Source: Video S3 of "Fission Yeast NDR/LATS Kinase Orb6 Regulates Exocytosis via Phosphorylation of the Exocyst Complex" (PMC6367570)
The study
The authors ask how Orb6 controls cell polarity and growth in the rod-shaped yeast Schizosaccharomyces pombe, and whether this depends on Gef1, an activator (GEF) of the polarity GTPase Cdc42. They use orb6-as2, an analog-sensitive allele (M170A, at the endogenous locus) whose kinase can be blocked by the drug 3-BrB-PP1, dissolved in methanol.

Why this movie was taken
It is the solvent control; methanol is added without the drug. Left panel: orb6-as2 cells; right panel: gef1Δ orb6-as2 cells. Both express CRIB-3mCitrine, a reporter of active Cdc42 (Cdc42-GTP). The display appears to be inverted greyscale, so darker means more signal. Live fluorescence imaging; each frame is a maximum projection of eleven Z sections 0.7 µm apart. Frames are 10 min apart, 330 min in total; methanol is added 30 min after the start, and the label "+ Methanol" marks it. No scale bar is given.

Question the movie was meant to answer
In each genotype, where is the Cdc42-GTP reporter, and how do cell shape, growth and division proceed, before and after methanol is added?

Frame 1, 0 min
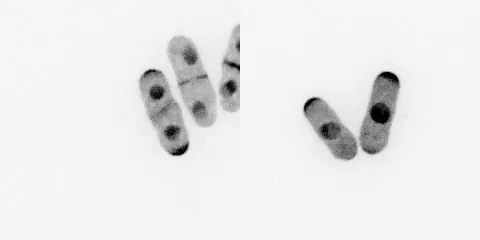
Fission yeast grow as rods by confining active Cdc42 to the cell tips, where it directs actin and secretion to build new wall; before division, Cdc42 activity moves to the middle to support septation. Two GEFs, Scd1 and Gef1, activate Cdc42. In earlier work Orb6 phosphorylated Gef1 and promoted its binding to a 14-3-3 protein, which keeps Gef1 off the cortex (PMC8228308), so blocking Orb6 let Cdc42 activity spread. Here no inhibitor will be given, so Orb6-as2 should stay active, and the movie tests whether solvent alone disturbs polarity with or without Gef1.

Before methanol, both genotypes are rod-shaped and polarized. The orb6-as2 cells are at or just past division. One pair has a nucleus on each side of a faint septum and CRIB caps at both outer tips, so the daughters have probably already resumed growth at their old ends. Its neighbour has CRIB at the septum, weaker at the centre, and almost none at its tips, as expected during cytokinesis; a third cell also has strong division-site signal. The two gef1Δ orb6-as2 cells each have one nucleus and one strong cap; the smaller has nothing clear at its other end, while the larger has a thin, much weaker rim there. This strong asymmetry fits the old-end growth known for gef1Δ, but also normal cells early in the cycle. Nuclear signal is a known feature of CRIB reporters, so the cortical signal is the readout of Cdc42 activity.

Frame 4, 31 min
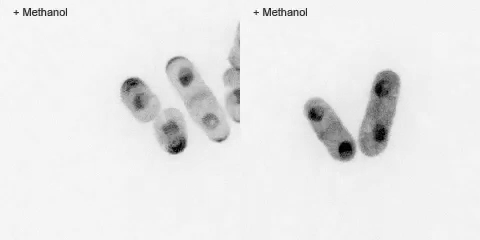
Cdc42 activity is switching between tips and division site with the cell cycle in both genotypes, and the methanol label, on from 21 min, brings no visible spread of CRIB along the sides. In orb6-as2, the first pair is already notched and bent at its septum by 10 min, so it parts before methanol; each daughter keeps CRIB at its old end while the new end stays bare, the usual monopolar start after birth. In its neighbour, septal CRIB filled in across the middle, shortened, probably as the ring closed, then dropped by 31 min as caps returned to both old ends. This suggests that active Cdc42 is handed back to the tips once the septum is built, here before the daughters part.

Both gef1Δ cells went through mitosis. The smaller lost its cap as its nucleus elongated at 10 min, before methanol. The larger lost its weak second rim by 10 min and its main cap between 21 and 31 min, as its nucleus divided, so cap loss tracks mitosis, not solvent. Cells this close to division would normally be bipolar, so their strongly one-sided caps favour gef1Δ monopolarity, though the larger was not strictly one-ended. Neither yet shows a strong division-site band.

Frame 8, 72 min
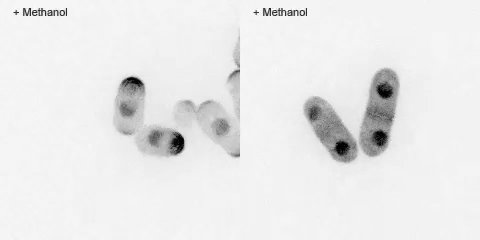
The orb6-as2 cells finish dividing and return to tip growth in methanol, while the gef1Δ orb6-as2 cells are still in cytokinesis. The second orb6-as2 pair separates between 41 and 52 min. One sister swings away abruptly, as expected when septum digestion lets turgor round out the new ends; its later short outline with no visible nucleus probably means it tipped out of the imaged depth. The other keeps CRIB at its old end and gains a new-end patch, strongest at 62 min and weaker at 72. The first daughters hold strong old-end caps and lengthen, with only faint new-end signal.

The larger gef1Δ cell now builds a thin CRIB line between its nuclei, so another activator, probably Scd1, can serve the division site. The line stays weak, about 1.3 times the surrounding cytoplasm against about threefold in the second orb6-as2 pair at 10–21 min. Gef1 is known to arrive at the division site first and to help bring Scd1 there (PMC8228308), so its absence could explain the weaker band. The smaller cell shows at most a faint band. Neither has separated, regained caps or lengthened much. Their nuclei divided only about 40–50 min ago, so this alone does not show a delay. CRIB does not spread along the sides in either genotype.

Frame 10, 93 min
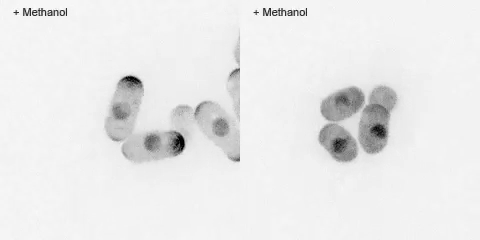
The gef1Δ orb6-as2 cells complete cytokinesis in methanol about an hour after their nuclei divided, so septation and separation do not require Gef1. The orb6-as2 divisions seen so far began before the movie, so they give no full duration to compare. The smaller gef1Δ cell parts by 82 min. In the larger, the CRIB line resolves into two close lines at 82 min, probably the new membranes on either side of the septum, and the daughters come apart by 93 min. As the pairs swing out of line, one daughter shows no nucleus and has probably tilted out of depth. The newborns are short and stubby, with mostly diffuse CRIB and only faint new-end signal in one; the darker end of another may be overlap with its sister. None has yet rebuilt a strong old-end cap.

The orb6-as2 daughters keep their old-end caps, and a faint rim begins to show at their new ends. Both look longer, although one gains length too fast for growth alone and has probably also flattened into view. In the second pair's visible daughter, new-end CRIB is clear at 82 and 93 min, about 40 min after birth, so early bipolar activation is plausible.

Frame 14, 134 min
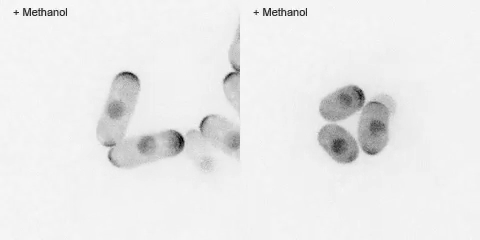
Both daughters of the first orb6-as2 pair now activate Cdc42 at the new end as well, which is how fission yeast pass from monopolar to bipolar growth (new end take-off). CRIB builds from a faint rim to about 2.5 times the cytoplasmic signal at each new end, and both cells lengthen without widening. The old-end caps dim slightly, but the cytoplasm dims in step, so this looks like overall fading rather than loss of Cdc42 activity to the new end. In the second pair's visible daughter, new-end CRIB rises and falls; Cdc42 oscillations are known at tips, but 10-min sampling cannot resolve them. A nucleus emerges in its faint sister, supporting tilt rather than loss of the cell.

The gef1Δ orb6-as2 daughters rebuild polarity late and lengthen by only a few percent. One forms a distinct cap at its old end by 134 min, and another gradually gains a weaker old-end crescent; a thin rim at its opposite end lies over its faint sister and cannot be assigned. The third remains mostly diffuse. Scd1 probably drives this recovery. CRIB still does not spread along the sides in either genotype.

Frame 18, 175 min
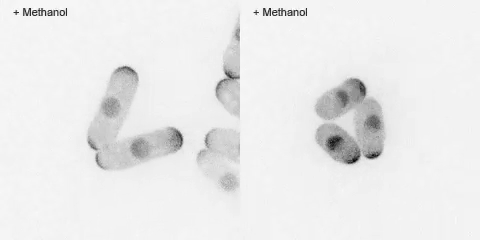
The orb6-as2 cells are now in bipolar growth. Both first daughters keep CRIB at both tips and lengthen by roughly a sixth while their width and bare sides hold. Their new-end crescents persist, while the old-end caps weaken from 165 min, so active Cdc42 becomes more evenly shared between tips. The cytoplasmic signal hardly changes over these frames, so fading alone does not explain the weaker caps. Competition for limiting regulators is possible, but the new ends do not gain what the old ends lose; a tip fluctuation or late-cycle decline is as likely. The second pair's tilted sister settles into view, its nucleus sharpening and a CRIB rim showing at one tip.

In gef1Δ orb6-as2, all three visible daughters are now monopolar, with caps at their old ends, and starting to elongate, still much shorter than the orb6-as2 cells. One cap strengthens at 144–155 min, then partly fades; the formerly diffuse daughter builds a clear cap only at 165 min. Scd1 can therefore probably sustain a single growth site, while second-tip activation lags without Gef1. The faint fourth daughter is lost from view by 155 min, probably by tilting or drifting away; its fate is unknown.

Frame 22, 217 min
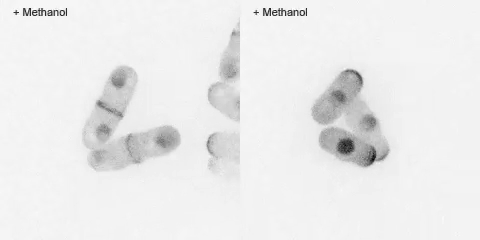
The first orb6-as2 daughters have completed a growth cycle in methanol and re-entered division, moving active Cdc42 from both tips to the middle. The upright daughter goes first: at 186 min its nucleus is stretched and its old-end cap has thinned while the new-end crescent persists, and by 196 min it has two nuclei, bare tips and faint medial CRIB, which becomes a sharp line across the cell by 217 min. Its sister still has caps at both ends at 196 min, perhaps with a first faint medial rim, then shows two nuclei, no caps and a medial band at 206 min. This staggered, abrupt loss fits mitotic redistribution better than bleaching. It comes about 185–195 min after they parted. The medial signal probably supports ring and septum assembly; neither cell has separated.

All three gef1Δ orb6-as2 daughters remain mononucleate and monopolar. The upper and lower ones both lengthen clearly, by about 15–20%, the upper cap dipping at 186 min and then recovering, while their opposite ends stay largely bare. The right-hand cell's fainter cap may partly reflect tilting beneath its neighbour. They separated more than an hour after the first orb6-as2 pair, so their lag need not mean slower interphase. CRIB still stays off the sides.

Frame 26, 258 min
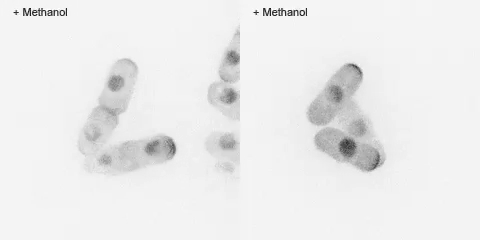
The orb6-as2 daughters carry out cytokinesis in methanol and start to hand active Cdc42 back to the tips. In the upright cell, septal CRIB stays strong to 227 min, fades by 248, and by 258 the cell is notched and bent at the septum as the daughters part, probably through septum digestion and turgor. Its upper tip regains only a faint rim. In its sister, a hoop of CRIB seen obliquely thickens, then condenses into a dense central patch at 237 min, probably tracking ring closure and septum ingrowth. That signal then collapses as a strong cap forms at one old end, before any visible separation; the other end stays faint. The second pair's visible daughter also clears its tip cap between 217 and 227 min, and by 237 a nucleus lies near that tip, so it has probably divided its nucleus about 175 min after birth.

The upright cell took about an hour from two nuclei to separation, much like the earlier gef1Δ cells, so these few cells show no gef1Δ delay in that step. Its medial CRIB was nevertheless much stronger than theirs.

The gef1Δ orb6-as2 cells remain mononucleate, and the upper and lower ones elongate from single capped ends by a further 13% or so, with no spread of CRIB along the sides.

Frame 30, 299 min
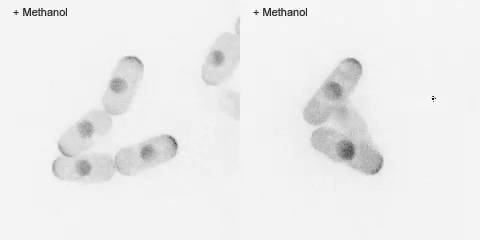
All four daughters of the first orb6-as2 pair's cells now restore active Cdc42 at their old ends while the new ends made by division stay largely bare, so the monopolar start seen at the first birth repeats in methanol. The upright pair parts first, and its old-end crescents build from faint rims to clear caps by 289–299 min. In the other pair, the septum shows at 268 min, the junction notches at 278, and the sisters are nearly apart by 289, over 70 min after two nuclei appeared. One kept its cap throughout; the other's appears as it tilts into view. The capped sister's nucleus moves toward the cell middle, probably pushed by interphase microtubules.

The upper and lower gef1Δ orb6-as2 cells stay mononucleate and monopolar and lengthen by a further 7–8%. At more than 200 min after separation they are past the 175–195 min at which orb6-as2 cells became binucleate, so their interphase is probably longer, perhaps because they were born short. The third daughter, partly hidden, loses its visible cap; its nucleus turns diffuse by 289 min, and at 299 a smaller nuclear signal lies almost a cell width nearer its opposite end. This is probably mitosis with the second nucleus hidden under its neighbour, though tilting could mimic it. CRIB stays off the sides.

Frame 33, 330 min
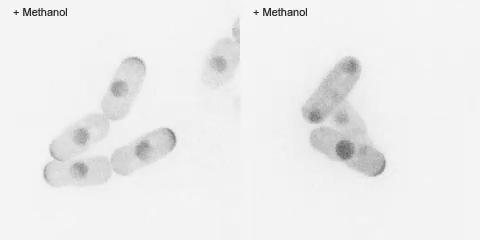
The upper gef1Δ orb6-as2 daughter now enters mitosis and clears active Cdc42 from its growing tip, so cells without Gef1 still dismantle their single growth site at division. It stops lengthening as its cap fades from 309 min; the cap is gone by 320, when the nuclear signal is blurred and drawn out. By 330 min two compact nuclei sit near opposite tips, as expected late in anaphase when the spindle has pushed them apart. No medial CRIB band is visible yet. It became binucleate about 240 min after separation, later than the 175–195 min in orb6-as2, though one short-born cell cannot show that loss of Gef1 is the cause. The lower daughter keeps one clear nucleus and a one-ended cap and still lengthens. The third has a compact nucleus at one end, and at 330 min a second faint spot shows through the lower cell, which supports an earlier, partly hidden mitosis.

The four orb6-as2 daughters stay monopolar, with bare new ends and modest lengthening. Through the final frame, methanol causes no visible lateral spread of CRIB, widening or arrest of elongation in either genotype. In the companion inhibitor movie, orb6-as2 cells barely elongate although their tips keep CRIB, so continued elongation is the control's most telling result.

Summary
Fission yeast grow where cortical Cdc42 is active, and redeploy that activity with the cell cycle: to the tips in interphase and the middle for cytokinesis. In orb6-as2, the first pair parted by 10 min, before methanol, with CRIB at the old ends. Both daughters added new-end CRIB by 134 min and elongated as rods from both tips through 175 min. They cleared their tips and became binucleate by 196–206 min, built medial CRIB, and parted at about 258 and 289 min. Their four daughters then grew from old ends only.

The gef1Δ orb6-as2 cells began with one strong cap each (the larger also had a weak second rim that vanished by 10 min), lost them around mitosis and separated by 82–93 min; thin, weak medial CRIB was clear only in the larger cell. The short daughters rebuilt old-end caps slowly, at about 134–165 min, and the two clearly visible ones lengthened by about two-thirds or more from one end. One lost its cap by 320 min and showed two separated nuclei at 330 min; a partly hidden one probably divided its nucleus by about 299 min. Probably Scd1 sustains this remaining Cdc42 activity.

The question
In both genotypes, cortical CRIB occupies tips or the division site before and after methanol, without visible lateral spread or widening, and cells keep elongating. Orb6-as2 cells progress from monopolar to bipolar growth, divide and restart monopolar (0, 175, 258, 330 min). The gef1Δ orb6-as2 cells stay largely monopolar but remain rods and divide (0, 72, 175, 330 min).

The movie clearly shows that these cells keep their polarity and growth in solvent. In the companion inhibitor movie, orb6-as2 cells barely elongate although their tips keep CRIB. The genotype comparison is answered only partly: few cells are followed, some tilt or overlap, and the pre-methanol period is short. From two nuclei to separation took roughly 50–70 min in gef1Δ and 60–80 min in orb6-as2, so no delay is seen in that step. Nuclear CRIB is not cortical Cdc42 activity, and the signal fades by more than half overall, so only comparisons with cytoplasm are safe. Without inhibitor, it cannot test Orb6's role or its dependence on Gef1.

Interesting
1. Polarity can return before daughters part. In three of the four orb6-as2 divisions followed, at least one old end had a cap before separation; gef1Δ caps reappeared only about 40–80 min after it. Medial CRIB was also weaker in gef1Δ, about 1.3 times cytoplasm against about 2.6–3.7 times. Gef1 may strengthen division-site activity and speed repolarization. The early caps are clear, but the genotype difference rests on few cells. Faster imaging of many cells with septum and ring markers, plus Gef1 re-expression, would test it.

2. The upper gef1Δ daughter took about 240 min from separation to two nuclei and the lower was still mononucleate at about 250, against roughly 175–195 in orb6-as2; the partly hidden one probably took about 205. They were born short and barely elongated for the first 50 min, so slow one-ended growth may delay reaching division size. Confidence is low (three cells). Tracking birth length, growth rate and length at mitosis would separate size from direct cell-cycle effects.

3. Orb6-as2 new ends activated without an obvious cost to the old ends: the caps dimmed only in step with the cytoplasm until about 155 min, then fell at 165–175, continuously to mitosis in one daughter but with recovery in the other. This argues against simple competition for Cdc42 regulators at take-off, though 10-min sampling could miss oscillations. I am moderately unsure. Rapid imaging with bleaching correction and tagged Scd1 or Gef1 would test it.

